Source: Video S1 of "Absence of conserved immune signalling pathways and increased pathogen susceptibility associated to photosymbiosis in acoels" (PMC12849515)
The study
The authors ask how immunity and photosymbiosis are related in acoels, soft-bodied marine worms. They expose living animals, isolated in individual wells of filtered artificial sea water, to the marine bacterium Vibrio coralliilyticus and monitor them, mainly over 2 days. They compare a species that carries symbiotic algae with Hofstenia miamia, which carries none.

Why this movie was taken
It documents one Hofstenia miamia during such an immune challenge. Adults of this species were used. The bacterial dose for this individual and the time since exposure are not stated. It is a colour recording with no fluorescent marker or stain, in a single panel, probably taken with a phone mounted on a stereo microscope, as described for the study's pictures. The view of the well shifts between the first and last frames. There is no printed clock or scale bar, and the real frame interval is not given. Which end of the animal is anterior is not labelled.

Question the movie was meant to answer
What do the body and behaviour of an animal exposed to bacteria look like, and does anything change in or around it during the recording?

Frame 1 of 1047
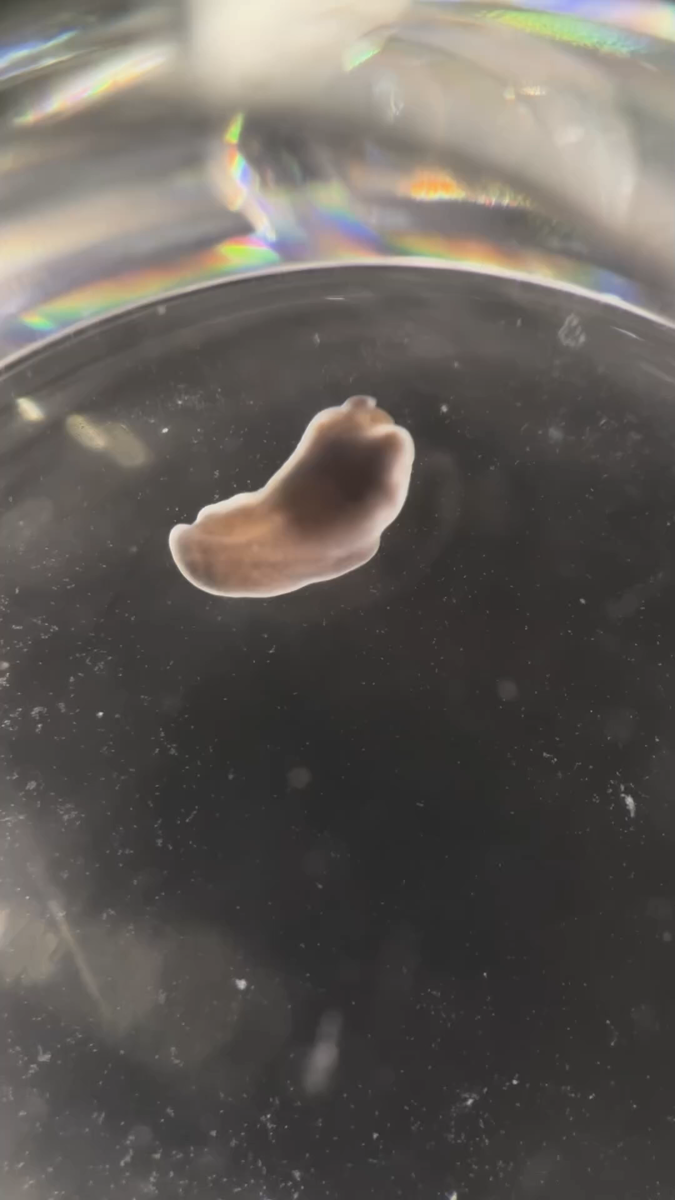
*Hofstenia miamia* meets bacteria with a simple body: a ciliated, gland-rich epidermis over body-wall muscle, a mouth and muscular pharynx at the anterior end, and a digestive tissue with no through-gut, anus or circulatory system. In healthy acoels, cilia drive gliding, muscle bends and shortens the body, and gland cells secrete mucus. Defence must therefore rest on the epithelial barrier, its secretions and innate responses of internal cells. Neoblasts, the stem cells, can replace lost tissue. With no symbiotic algae, this species shows how an acoel handles *Vibrio* without photosymbionts to protect.

The animal is now bent and compact, its outline gently lobed, which suggests that body-wall muscle is contracted unevenly; a single frame cannot separate this from an ordinary turn. Its margin looks continuous, with no obvious open wound or shed tissue. One half is dark and opaque, perhaps from gut contents, pigment or thickened, contracted tissue, while the other is paler and more translucent. A small knob beside a notch tips the dark half; it could be a local contraction, a protruding mouth region or early damage, and does not settle which end is anterior. Individual bacteria are too small to see here, so the specks in the water do not report the infection.

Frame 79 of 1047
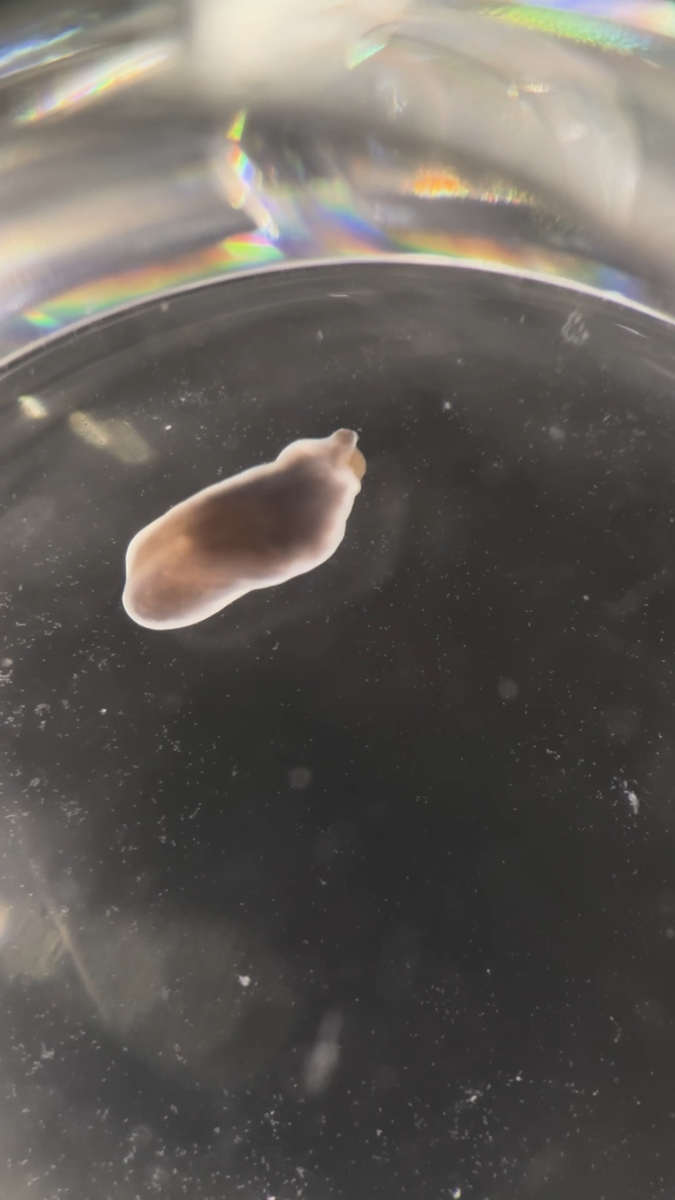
The worm is alive and actively moving: it uncurls from its bend into a straighter, stout oval while the pale end advances about a quarter of a body length and the knobbed end follows a shorter way. The specks around it barely shift, so this is its own movement. Body-wall muscle on the inner side of the bend probably relaxes as the opposite side shortens, while ventral cilia may add glide, though no beating can be resolved. The blunt leading end is likely anterior, making the knob probably tail tissue rather than the mouth region I suggested.

The dark mass extends toward the leading half as the body reshapes, which fits displaced internal tissue or gut contents better than fixed skin pigment. The knob persists as a narrow tip, and the tan, rounded bulge beside it becomes more exposed. This weakens a passing contraction and leaves extruding or damaged tissue possible, though straightening alone could unmask the bulge. Nothing visibly detaches.

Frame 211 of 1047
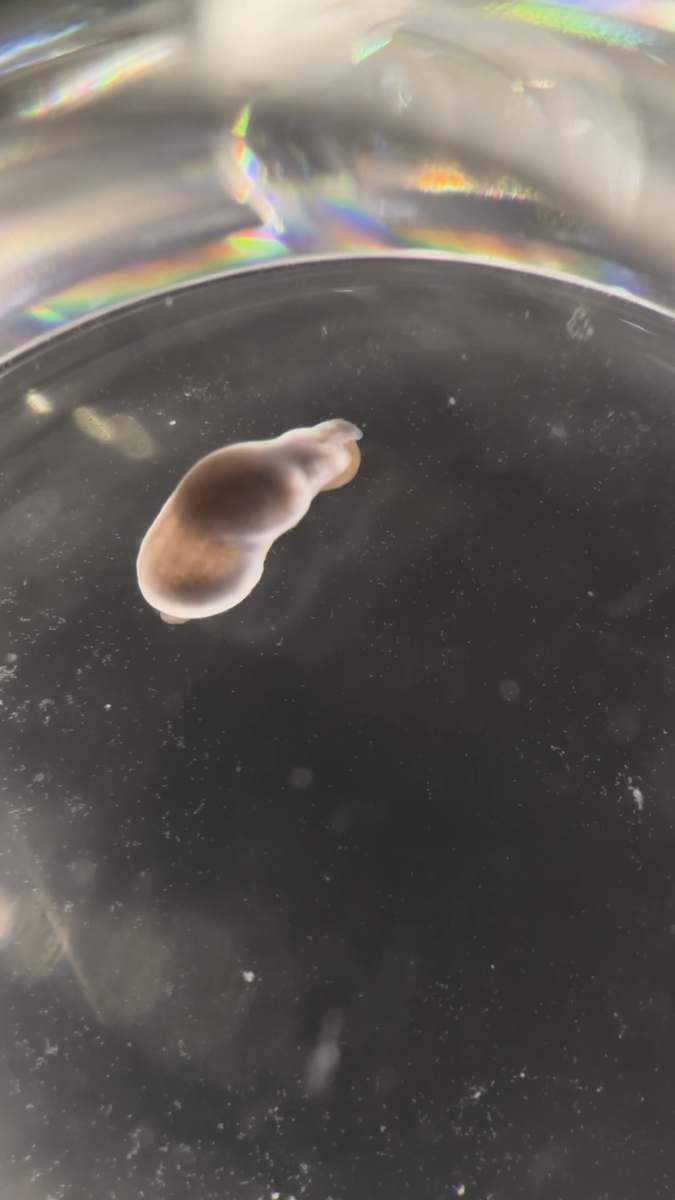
The worm squeezes and reshapes itself almost on the spot. The knobbed end narrows into a slender stalk while the pale end widens, then a waist forms between them; by the end the pale half has slimmed again and the dark middle has swollen. Circular muscle probably tightens in one region and pushes soft internal tissue into relaxed neighbours, like a peristaltic wave. The dark mass compacts and shifts with these squeezes, which supports mobile gut contents or internal tissue. The pale end makes no net advance, so this is not effective travel, and ordinary probing could look the same as irritation by bacteria.

The tan bulge beside the knob becomes more exposed as the stalk thins, keeping nearly the same place. Smaller tan edges show briefly at the waist and then under the pale tip. This shifts my reading from damaged tissue at one end toward tan material beneath the body, perhaps secretion or expelled contents, though folded or everted tissue remains possible. The pale margin stays continuous, and nothing visibly separates.

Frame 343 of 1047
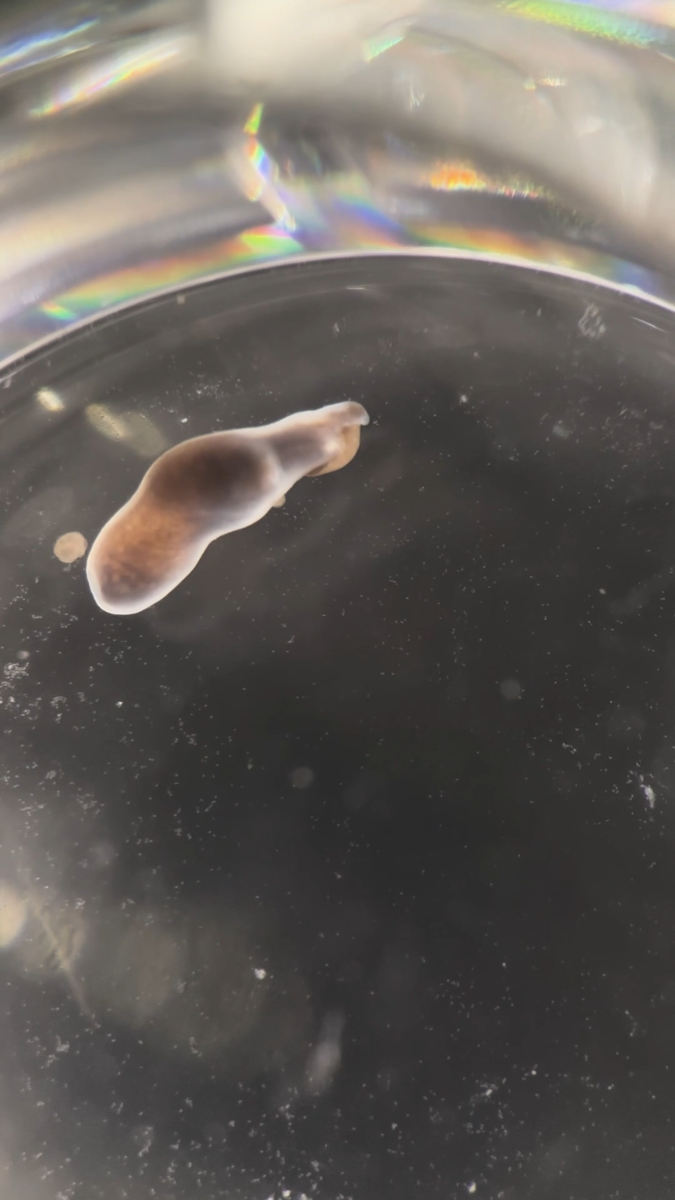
The worm lengthens by roughly a fifth, with the knobbed end almost fixed while the pale end pushes outward. Circular muscle probably narrows the body as longitudinal muscle relaxes, and the knobbed end may be held by mucus or its contact with the tan bulge. The pale tip first retracts and puckers, then points and extends, which looks like active probing.

As the tip draws back, the tan edge beneath it proves to be a separate, rounded lump, about a tenth of a body length across. The floor it emerges over was bare before the worm covered it, so the worm carried it there or released it. It then drifts along in front of the tip by over a tenth of a body length across an open gap. The extending tip touches it, it rounds the side of the front, and it keeps drifting with a gap again. Pushing alone therefore cannot move it; currents from the worm's cilia are likelier, though motion of its own is not excluded.

It could be expelled contents, mucus-bound tissue or an egg. *Hofstenia miamia* squeezes its body to bring each egg forward and lays it through the mouth, probably gluing it down with mucus [PMC13004597]. The earlier squeezes would suit laying, but this lump is not glued, and its release was not seen.

The larger bulge and a small tan bump at the waist stay beside the worm, whose margin remains continuous.

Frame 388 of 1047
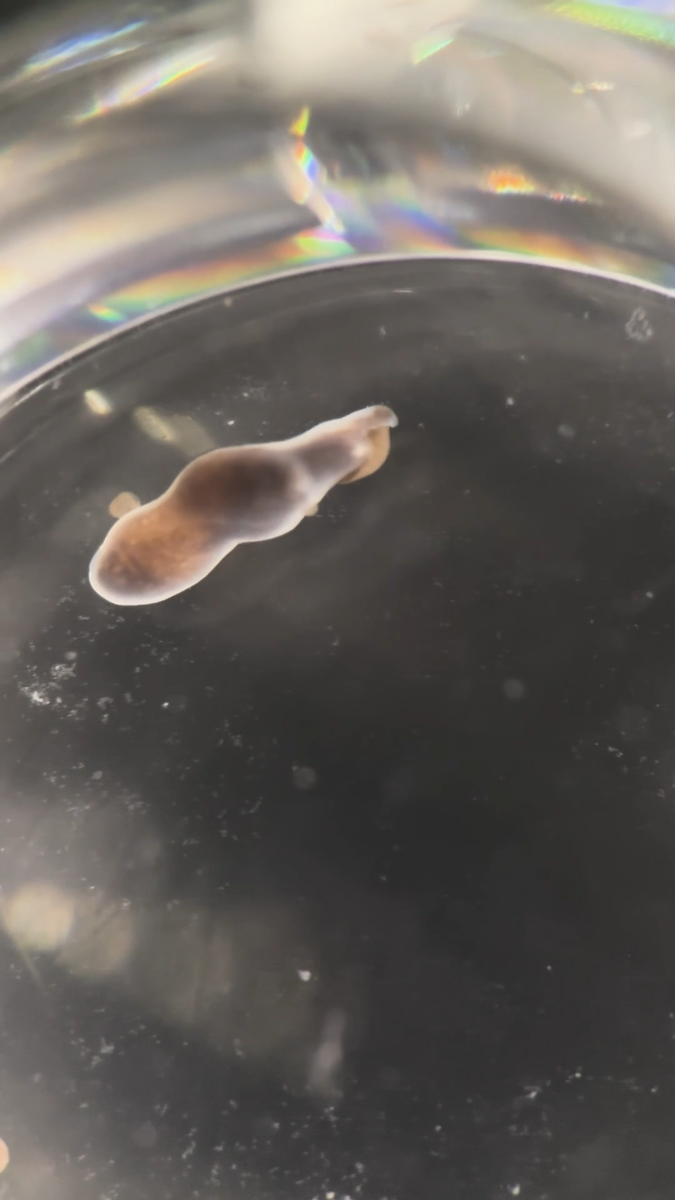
The worm moves its pale end slowly forward, and this time the rear follows. Relative to specks on the well floor, the tip gains a little over a tenth of a body length and the knobbed end about half as much, so the body also stretches slightly. The waists and dark mass barely change, so this is probably ciliary glide plus gentle elongation rather than new squeezing, and it supports the pale end as anterior.

The loose tan lump slips back from beside the tip and ends up against the flank, partly tucked under it and still moving. Cilia beating rearward would carry it this way, though the advancing body could also push it. The larger tan bulge and waist bump travel with the worm, so they are probably attached or held by mucus, and my idea that the bulge anchors the rear weakens.

The shifting view reveals another rounded tan object far from the worm. If it is the same material, loose expelled matter or eggs become likelier than fresh tissue loss.

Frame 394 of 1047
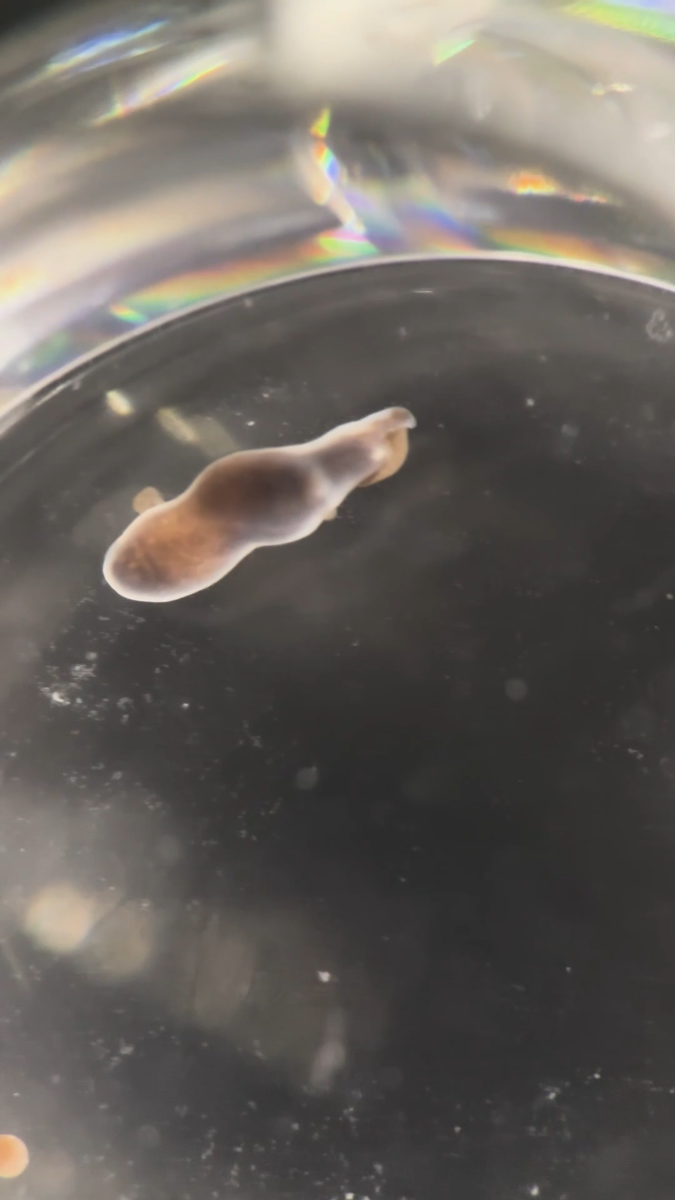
The worm keeps gliding: relative to specks on the well floor, its pale end gains another two to three per cent of a body length in only six frames, at least as fast as its average over the stretch before, while the knobbed end creeps by about one per cent. Both waists and the dark mass keep their form, so its body-wall muscle is probably holding a steady squeeze rather than sending a new wave along the body, and cilia supply the advance. So brief an interval says nothing about sluggishness caused by bacteria.

The loose lump slips rearward along the flank by a similar two to three per cent, opposite to the worm's advance, so it is not stuck there. The bulge and waist bump stay with the body.

The distant object, now more in view, looks smooth-edged and nearly circular, about an eighth of the body length across. That regular outline fits an egg or embryo better than a scrap of torn tissue, though a compact ball of expelled matter is possible. It looks rounder and more strongly coloured than the lump at the flank, so my suggestion that they are the same material remains unproven.

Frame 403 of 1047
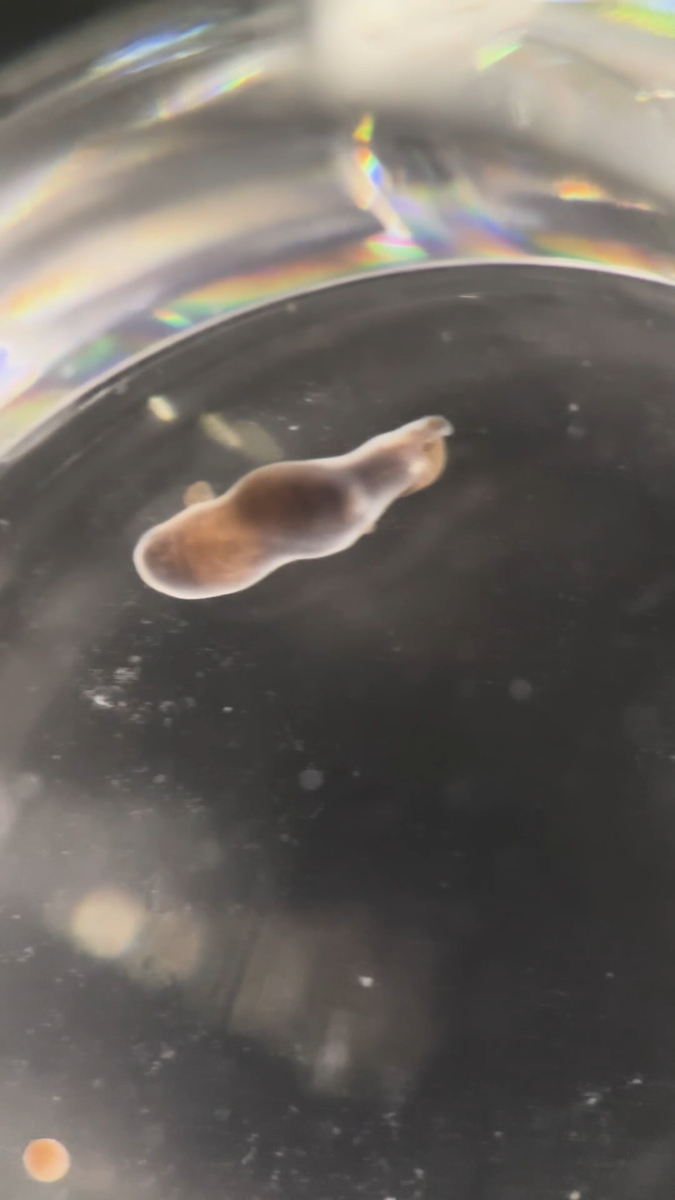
The worm keeps moving, now with more steering: against the floor specks its pale end advances about three per cent of a body length and swings a few degrees toward the side where the loose lump lies, while the knobbed end creeps after it. Body length, waists and dark mass stay nearly the same, so a new squeezing wave is unlikely. Slightly stronger longitudinal muscle tone on that flank, together with ventral ciliary glide, would probably bend the course like this. The pace is only a little below that of the last few frames, and slow turning is still too little to tell normal exploration from a response to bacteria.

The loose lump is nudged slightly outward and rearward as the flank swings against it, which fits passive pushing. The tail bulge and waist bump again travel with the body.

The distant object, now wholly visible, is an unbroken circle that stays fixed relative to the floor specks. This modestly strengthens the egg or embryo reading, but its origin is still unseen.

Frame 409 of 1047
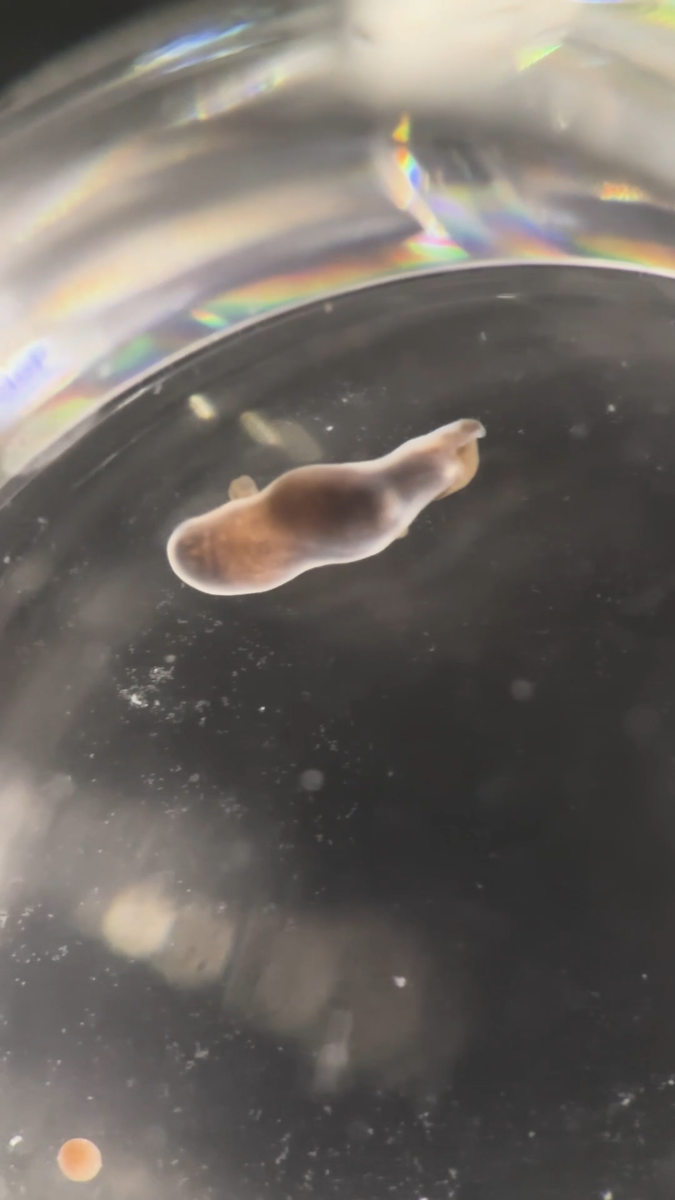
The worm stops advancing and only steers. Measured against the floor specks, its pale end gains no ground but swings another degree or two toward the loose lump, while the knobbed end stays almost in place. Length, waists and dark mass hold, so the circular muscle is probably keeping its squeeze as slightly stronger longitudinal tone on that flank turns the front. The pivot continues the earlier turn and does not separate exploration from a response to bacteria.

The lump slides rearward along the flank by about three per cent of a body length, more than it moves outward. Because the worm is not gliding forward, passive pushing alone explains this less well than I suggested; rearward-beating epidermal cilia may be carrying or rolling it, though the swinging flank probably contributes. Its slip also shows that it is not firmly attached.

The tail bulge and waist bump stay with the body, the margin remains continuous, and the distant sphere is unchanged.

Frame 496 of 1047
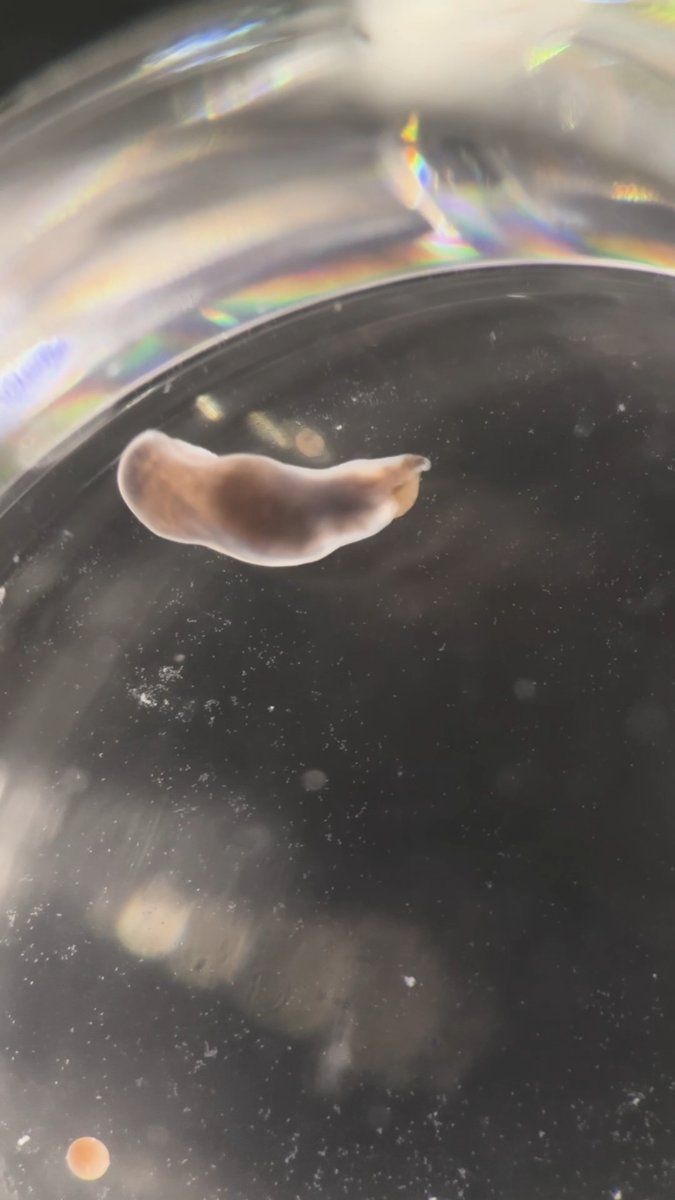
The worm turns its steering into real travel, swinging its body axis by roughly 25 degrees toward the lump's side. Against the floor specks the pale front pivots first while the knobbed end stays put; then the rear is drawn along increasingly quickly, ending about a fifth of a body length forward. Ventral cilia probably drive this glide, while longitudinal muscle shortens the inner flank, which becomes concave and puckers near the front as the outer flank bows. Such coordinated turning argues against severe impairment by bacteria at this moment.

The lump moves outward and rearward, opposite to the worm's advance, then stops as it clears the flank and reaches one of two pale fragments that have lain on the floor near the wall from the start. Rearward-beating cilia plus pushing explain this better than swimming of its own, although it may also have lodged against the fragment. It separates cleanly, with no visible tether or wound.

The tail bulge still travels with the body. The waist bump is no longer clear, perhaps hidden beneath the bowed flank, and the distant sphere has not moved.

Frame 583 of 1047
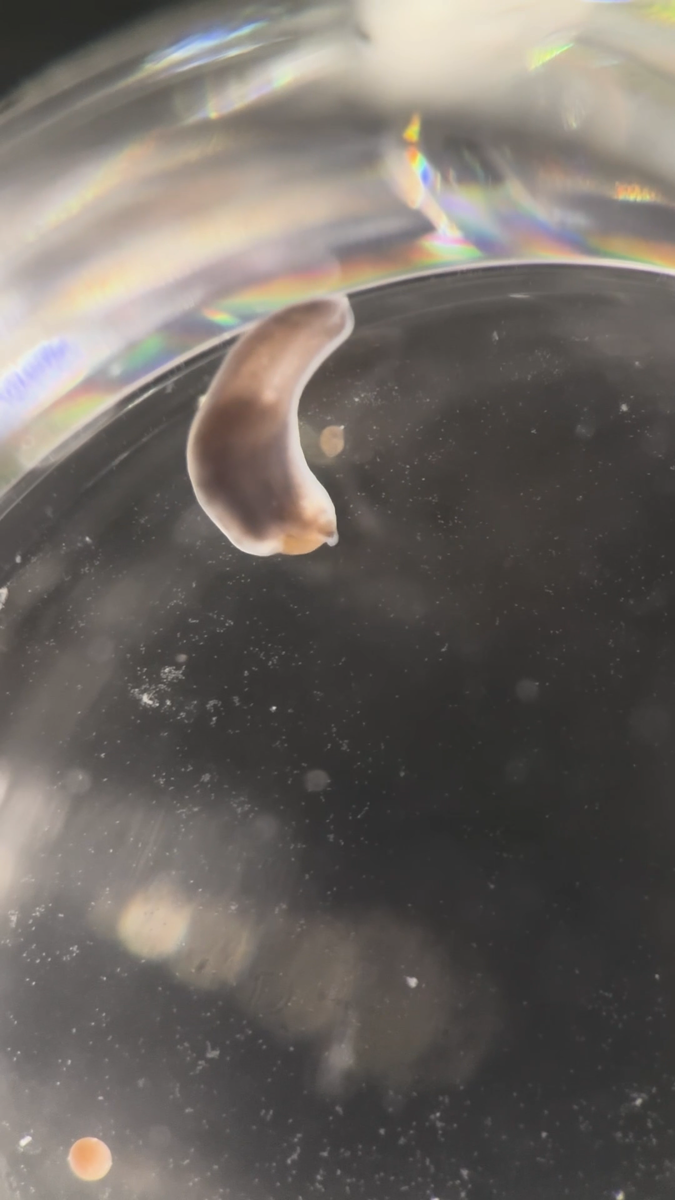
The worm completes a tight turn, rotating its whole axis by roughly 90 degrees until its pale front lies along the well wall. Longitudinal muscle on the inner flank probably stays shortened while the outer flank lengthens, as ventral cilia carry the front around. The front puckers into small folds, then swings fastest and smooths as it extends; the rear swings outward. Steering began before the tip reached the wall, but touch may now guide it. Both waists vanish, so the circular squeeze has probably relaxed, letting the dark contents settle into a broader rear mass. This coordination again argues against gross impairment, without excluding infection.

On the way the front and flank crawl over the two pale floor fragments and largely cover them.

The loose lump stays put until the curved flank sweeps close, then shifts away by under a tenth of a body length. With a visible gap between them, displaced water or ciliary currents are likelier than direct pushing. The tail bulge stays attached despite the swing, the margin remains continuous, and the distant sphere is unchanged.

